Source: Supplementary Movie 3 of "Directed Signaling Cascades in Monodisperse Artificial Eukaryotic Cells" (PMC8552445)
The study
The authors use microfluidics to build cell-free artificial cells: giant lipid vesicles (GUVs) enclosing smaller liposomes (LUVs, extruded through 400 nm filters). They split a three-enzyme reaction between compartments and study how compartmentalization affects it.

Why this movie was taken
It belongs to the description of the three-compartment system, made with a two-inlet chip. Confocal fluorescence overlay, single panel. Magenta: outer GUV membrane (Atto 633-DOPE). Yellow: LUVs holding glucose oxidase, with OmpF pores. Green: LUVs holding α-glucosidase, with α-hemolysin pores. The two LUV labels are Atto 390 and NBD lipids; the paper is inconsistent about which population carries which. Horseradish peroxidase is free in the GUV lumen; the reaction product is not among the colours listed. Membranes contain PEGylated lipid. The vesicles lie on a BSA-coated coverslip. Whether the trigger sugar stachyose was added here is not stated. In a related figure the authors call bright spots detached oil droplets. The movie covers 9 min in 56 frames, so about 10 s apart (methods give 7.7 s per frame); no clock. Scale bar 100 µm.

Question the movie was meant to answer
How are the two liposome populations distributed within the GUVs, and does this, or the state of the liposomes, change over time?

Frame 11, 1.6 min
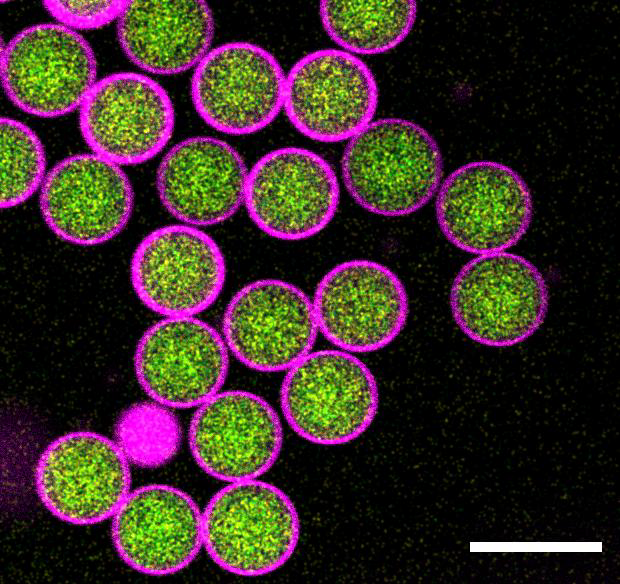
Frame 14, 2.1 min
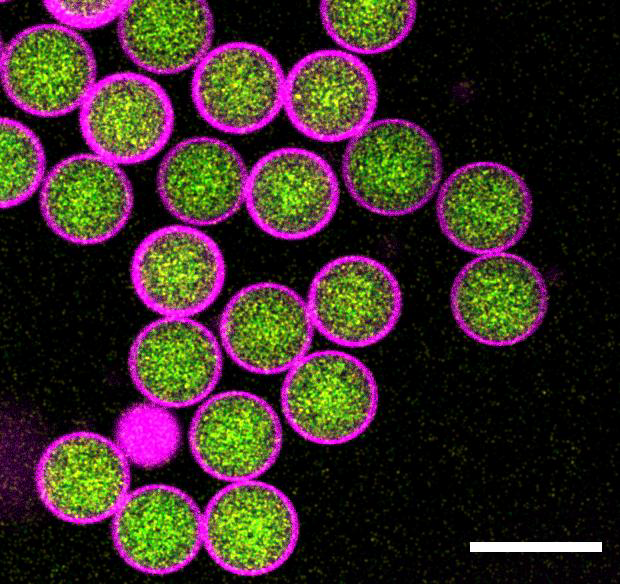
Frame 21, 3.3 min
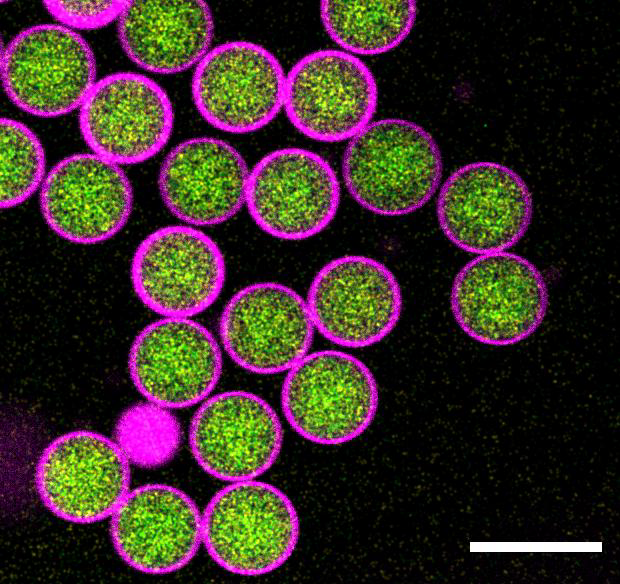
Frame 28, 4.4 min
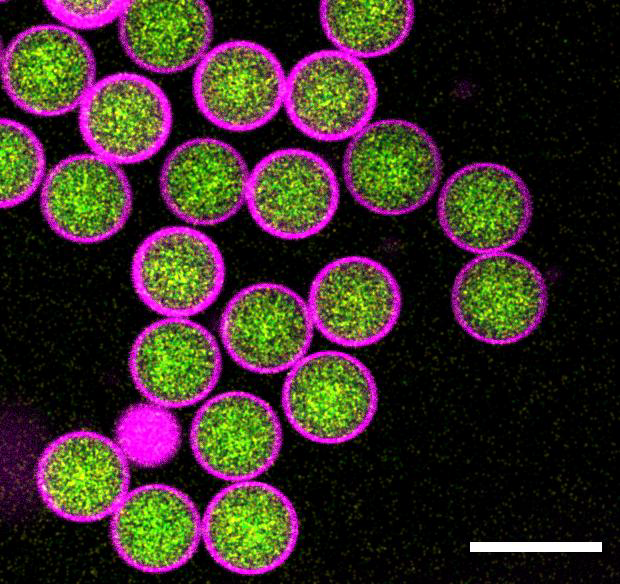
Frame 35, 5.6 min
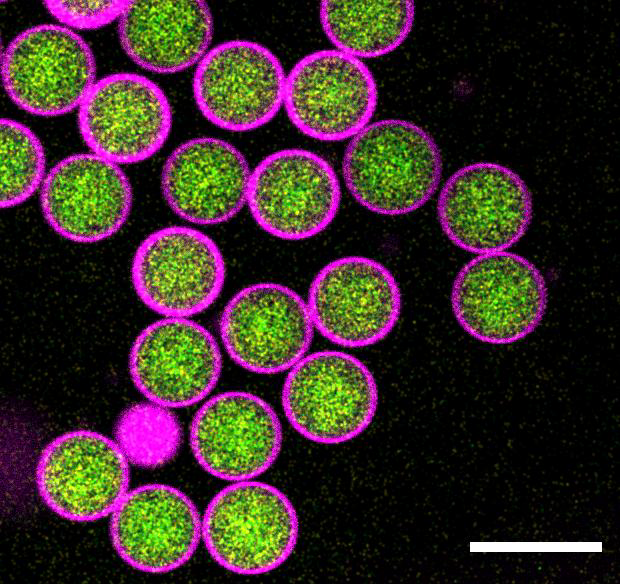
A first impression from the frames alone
The constant dye-filled body does not rule out focus drift: a focus change of a few micrometres could mimic the 4% narrowing. Seen: GUV sections narrow slowly by about 4% while their centres stay put, some contacts open into small gaps, and the dye-filled body keeps its size. The notes favour water loss and treat the body as a focus control. Inference from geometry: if the body (about 46 µm across) and the GUVs (about 70 µm) both rest on the glass, their equators lie near 23 and 35 µm. A plane sinking from about 25 to 21 µm would cross the body symmetrically about its equator, leaving its section unchanged, and would narrow the GUV sections by about 4%. It would also open gaps between spheres that still touch at their equators, with no movement of their centres. That covers every sign used for shrinkage, so the inferred 12% volume loss is weaker than stated. Against it: the section must sit near the body's equator, and the early contacts look tight. Real water loss remains possible.

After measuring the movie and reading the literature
Artificial cells probably shrink; focus drift alone fits poorly
All 19 measured artificial cells look about 4% narrower after nine minutes, and because 4 of 13 touching pairs draw together exactly as they narrow, real shrinkage explains this better than a slipping microscope focus.

The first reader asked whether slow narrowing of the vesicles, taken as water loss, could be a sinking focal plane. The warning about the body is sound. The claim that focus covers every sign is not.

What cannot be tested comes first: there is no z-stack, focus record or untriggered movie, and movie 4 is this same recording. The strictest geometric proof also failed. In 0 of 13 contacting pairs does the final centre distance fall below the starting sum of rim-centre radii, so focus drift is disfavoured but not excluded.

The narrowing is real in the pixels. All 19 fitted vesicles hold size until about frame 11, then lose 3.9 ± 0.2% by rim centre or 3.2 ± 0.3% by outer edge. The body stays within 0.15 px, yet a falling plane could produce 3.9% while changing the body by only about 0.2 px. It is a poor focus control.

The reader missed that some centres move. In 4 of 13 contacting pairs, covering seven vesicles, centre distance falls by 3.2-3.6%, in step with the radii and at nearly constant gap. The other nine pairs open. Drift alone would need four pairs to approach by coincidence at the matching rate. A focus-only model with everything resting on glass either makes pair 8-9 overlap or makes the body grow more than seen at the heights tried, and predicts a stronger size trend than measured at 33 px and above. Between 34 and 36 px its misfits are modest, so I give drift alone about 6% and real shrinkage about 90%. Volume loss is then about 9-10% in those seven vesicles; for the rest it is inferred.

The cause is untested. Movie 4's legend says the sample was triggered, and Methods give 50 mM stachyose without stated osmotic balancing. Shrinkage starts within a minute or so of resorufin. But vesicle by vesicle the two timings do not correlate, smaller vesicles narrow later rather than sooner, and liposome brightness does not rise by the expected tenth. Evaporation remains open.

I found no report of shrinkage in the passages, main figures 1-4 or supplementary figures S1, S3-S5 viewed. The nearest opened paper, PMC10859933, shows sugar-deflated vesicles staying round and smaller. What is left is a modest caution: compartment size may change while kinetics are measured. Z-stacks with and without osmotically matched trigger would settle it.

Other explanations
1. Focus drift alone, about 6%. For: the body cannot exclude it (a 33 to 28 px plane shift narrows GUVs 3.9% and changes the body by about 0.2 px); thick sectioning with the 20×/0.40 objective; 9 of 13 contacts open; all 19 GUVs narrow nearly together (spread 0.09-0.15 min), as drift would give, though a bath change would too; size trend is 2 SE from the zero of uniform shrinkage. Around 34-36 px the model's misfits are modest (about 0.6-2 px overlap in one pair, or a body change of about 0.3 px at 36 px). Against: lockstep approach in 4 of 13 pairs and the size trend, 3 SE or more below the prediction at 33 px and above.

2. Minor focus component on top of shrinkage, about 35%. In the four adhering pairs it is limited to about 5-10% of the narrowing, if they are truly in contact; rim broadening explains that remainder equally well.

3. Evaporation, about 25%. For: works without trigger, and no per-GUV link to the reaction was found. Against: flat for about 1.5 min, and the rate halves late.

4. Growing adhesion at constant volume, under 3%: all 19 narrow on free sides and the LUV cloud narrows.

5. Zoom or display change, under 1%: the body and the non-following pairs keep size or distance.

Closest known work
Nearest: PMC10859933 (passages opened): 40 mM excess glucose deflates GUVs, which stay round and smaller (about 20 to 17 µm radius) with visible buds. Same: osmotic narrowing with a round outline. Differs: electroformed, pore-free, fast. Left as new: slow narrowing in 19 pore-exposed, liposome-filled GUVs during an enzyme reaction; osmotic cause untested.

PMC5082891 (passages opened): size-selective nystatin pores with sugars change vesicle volume, towards swelling.

PMC4735860 (passages opened): octanol-made liposomes shed oil droplets and take α-hemolysin; explains the body as a likely oil drop.

PMC8552445 (source): same recording, no shrinkage found. Searches on focus artefacts and pore-bearing GUV shrinkage gave no match in titles and openings.

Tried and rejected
Went against my reading or gave nothing:
- Strict rigid-sphere bound with centroid radii: 0 of 13 pairs pass.
- Per-GUV link between shrinkage and resorufin timing: none; resorufin reaches each fraction earlier in 19 of 19. Size-timing trend opposite to expectation.
- LUV signals: green in the lumen rises only about 2-3% from frame 10 to frames 43-49 and is back near its start at frame 55; yellow falls about 5%. Conserved LUVs should rise about 10%; bleaching and clipping cannot be separated. Magenta lumen signal rises about 11%, which fits shrinkage or more out-of-focus membrane.
- Rim peaks: up in 19 of 19, by 5.3-8.5% in the four dimmest and 0.4-8.5% overall; clipping affects bright rims. Rims also broaden slightly.
- Body size as focus meter: too weak. An early body fit scattered 31-33 px and was replaced.
- Static faint spots: loose fits. Out-of-focus disc: steady, height unknown.
- Frames 1-2: some fits lost moving GUVs, not used. Exponential end point (6.3%) extrapolates and is not used.

